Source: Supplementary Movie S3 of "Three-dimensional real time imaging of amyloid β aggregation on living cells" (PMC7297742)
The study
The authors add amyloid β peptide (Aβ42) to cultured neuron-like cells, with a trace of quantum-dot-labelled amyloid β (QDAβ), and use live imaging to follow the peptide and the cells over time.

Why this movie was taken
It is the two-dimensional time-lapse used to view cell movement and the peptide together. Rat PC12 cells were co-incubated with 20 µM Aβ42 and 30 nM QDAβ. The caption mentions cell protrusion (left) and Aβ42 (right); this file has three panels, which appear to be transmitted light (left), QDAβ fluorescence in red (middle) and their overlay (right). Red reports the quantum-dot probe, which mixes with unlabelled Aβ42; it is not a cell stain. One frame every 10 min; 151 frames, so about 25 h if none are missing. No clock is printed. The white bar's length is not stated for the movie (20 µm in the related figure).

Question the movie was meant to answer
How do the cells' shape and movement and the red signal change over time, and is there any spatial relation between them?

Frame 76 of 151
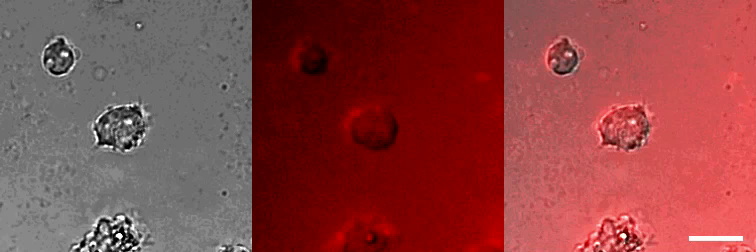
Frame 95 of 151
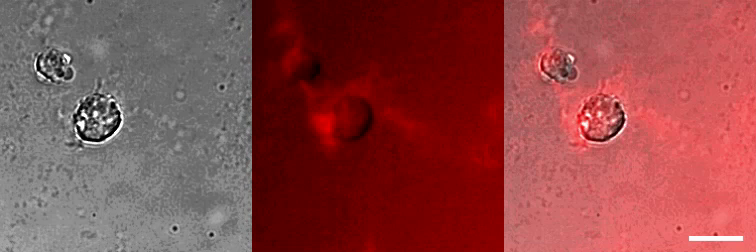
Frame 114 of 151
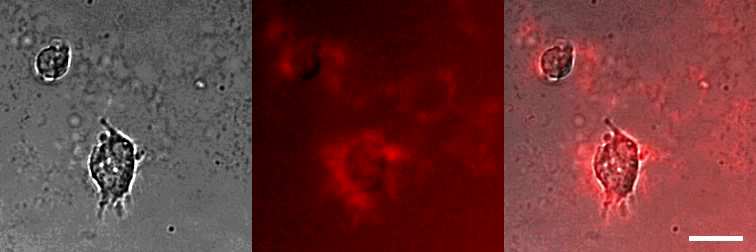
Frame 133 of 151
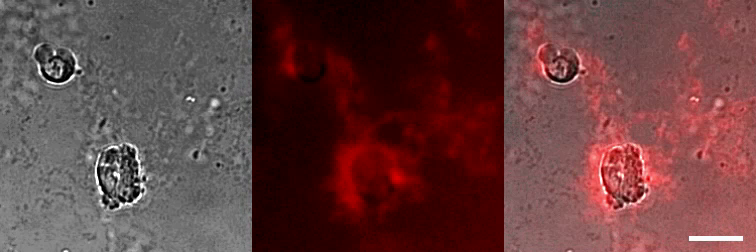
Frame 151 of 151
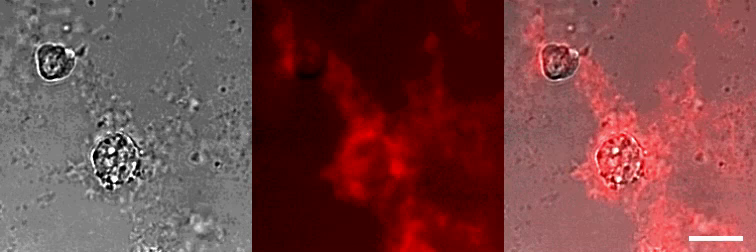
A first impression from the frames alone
The brightest QDAβ patch repeatedly sits at one small knob or side protrusion and appears to move with it. Seen: in frames 82, 86, 91, 95, 99 and 103 the brightest patch lies at or next to a small dark bead or tuft on the cell edge. From 112 to 133 it overlaps a persistent side knob that slides down the flank, and at 138 a longer side process stands there. Frame 108 fits less clearly. The notes describe the patch moving around the cell but not this landmark. Inference: the cell may gather aggregate at a specialised surface site, by retrograde flow and capping or at a uropod-like pole, or a sticky aggregate lump may itself be the knob. Known: actin-driven flow can cap surface-bound particles in other cells. One cell, widefield.

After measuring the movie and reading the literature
Amyloid clump and edge bead slide, then pause
On one cell, the brightest clump of labelled amyloid shifts around the cell edge, coincides with a small dark bead from about 18 hours, slides a short way down the cell's flank with it, and then both hold nearly still for about 3.5 hours while the cell changes shape, before the clump moves again.

The first reader saw the brightest amyloid patch repeatedly at one small knob, apparently moving with it, in frames 82-138. In this one cell that holds for 110-139 and is not shown before.

What speaks against it comes first. In 83-91 and 96-107 dark blobs are no commoner at the patch than elsewhere on the outline (p=0.35 and 0.15). Beads are often near, but none matches at 93-96, and the tuft and patch part at 105-107. Whether a single patch travels round the cell between 92 and 108 is also unproven: it jumps about 95 degrees between some frames.

From 110 the match is firm. Bead positions read from transmitted light lie within 6 px of the red maximum in 30 of 30 frames, median 2.0 px in 118-139, against about 40 px for random outline points. Those readings were not blind; an objective score agrees (110-117 p=0.007; 118-139, 0 of 300).

Patch and bead slide down the flank together at 112-117 and settle about 8-9 um lower by 120, after correction for drift that is itself only roughly measured before 116. Then they pause. For 22 frames the bead varies by 1-2 px against surrounding debris, while the body centroid varies by 11 px and the cell goes from spindle to round to three processes. At 135-139 the opposite crescent shifts with the body and the bead does not. But the pause ends: after 139 the patch moves about 15 px again. I therefore withdraw any claim of a permanent anchor.

The likeliest account (about 45%) is a sticky aggregate at a small bead or tether, dragged by the cell and held for a time by a local attachment. Actin-driven flow, or separate patches linked by eye, remain real rivals (about 20% each). Rigid rotation fails at 97-117, where the crescent does not turn with the patch, but is possible at 92-96. Nothing here labels membrane, actin or adhesion, so the bead's nature and the cause of movement are untested.

Only one of five other movies, S4, could test part of this: lumps stay put there without a matching persistent knob. The paper shows this cell in Fig. 3 and argues that aggregation starts at protrusions and needs actin; Figs 1 and 2 give snapshots and counts. It does not track this patch. The same group later reported lasting anchorage of endothelial cells by aggregates (PMC8685982). What is left as new is a slide-pause-move sequence in one cell.

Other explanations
1. Actin-driven flow, capping or a uropod-like pole (about 20%). For: at 97-117 the patch moves relative to the crescent, so rigid spinning fails there; the paper links actin to aggregation (Fig. 7). Against: direction reverses at 108, motion stops for 22 frames; no actin or membrane imaged live.
2. Different patches or beads coming and going, linked by eye (about 20%). For: 10-min sampling, jumps of about 95 deg at 92-94, objective test at chance before 108. Against: stable image pattern in 110-139 (neighbour-frame correlation 0.44 and 0.64).
3. Rolling of a loosely attached round cell (about 10%). For: possible at 92-96, where no second mark exists. Against: crescent does not co-rotate at 97-117; cell axis fixed at 112-117.
4. Stage drift or display artefact (about 5%). The slide exceeds drift and the pause survives correction, but early drift registration is weak.

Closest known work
Nearest opened: PMC8685982 (passages): same laboratory and probe; aggregates anchor human endothelial cells to the plate, sometimes at one region, while the cell keeps moving; that anchorage did not come loose. Differs: here PC12, a bead, a prior slide, and a hold that lasts about 3.5 h and then ends.
PMC7297742 (source, opened): aggregation starts where protrusions form and needs actin; no patch or bead tracking.
Not opened, abstract openings only: PMC2518865, virus particles carried along actin-rich protrusions; PMC5327471, tomography of fibrils at cell surfaces, static.
Left as new: only the slide-pause-move sequence of one patch with one bead, in one cell.

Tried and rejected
My first version said the patch became fixed to the dish; a check shows it moves again after 139, so that is narrowed to a 22-frame pause and its probability lowered from 65% to 45%. The slide was reduced from 12 um to about 8-9 um, because 117 overshoots. First automatic knob score was at or below chance even at 112-137 where the bead is plain; its outline included the knob, so it failed its positive control and was discarded. Automatic outline failed at 82-86; centres set by hand. The Movie S4 lump tracker hit its box edge; not used. Searches for Abeta capping or surface transport found no direct match.

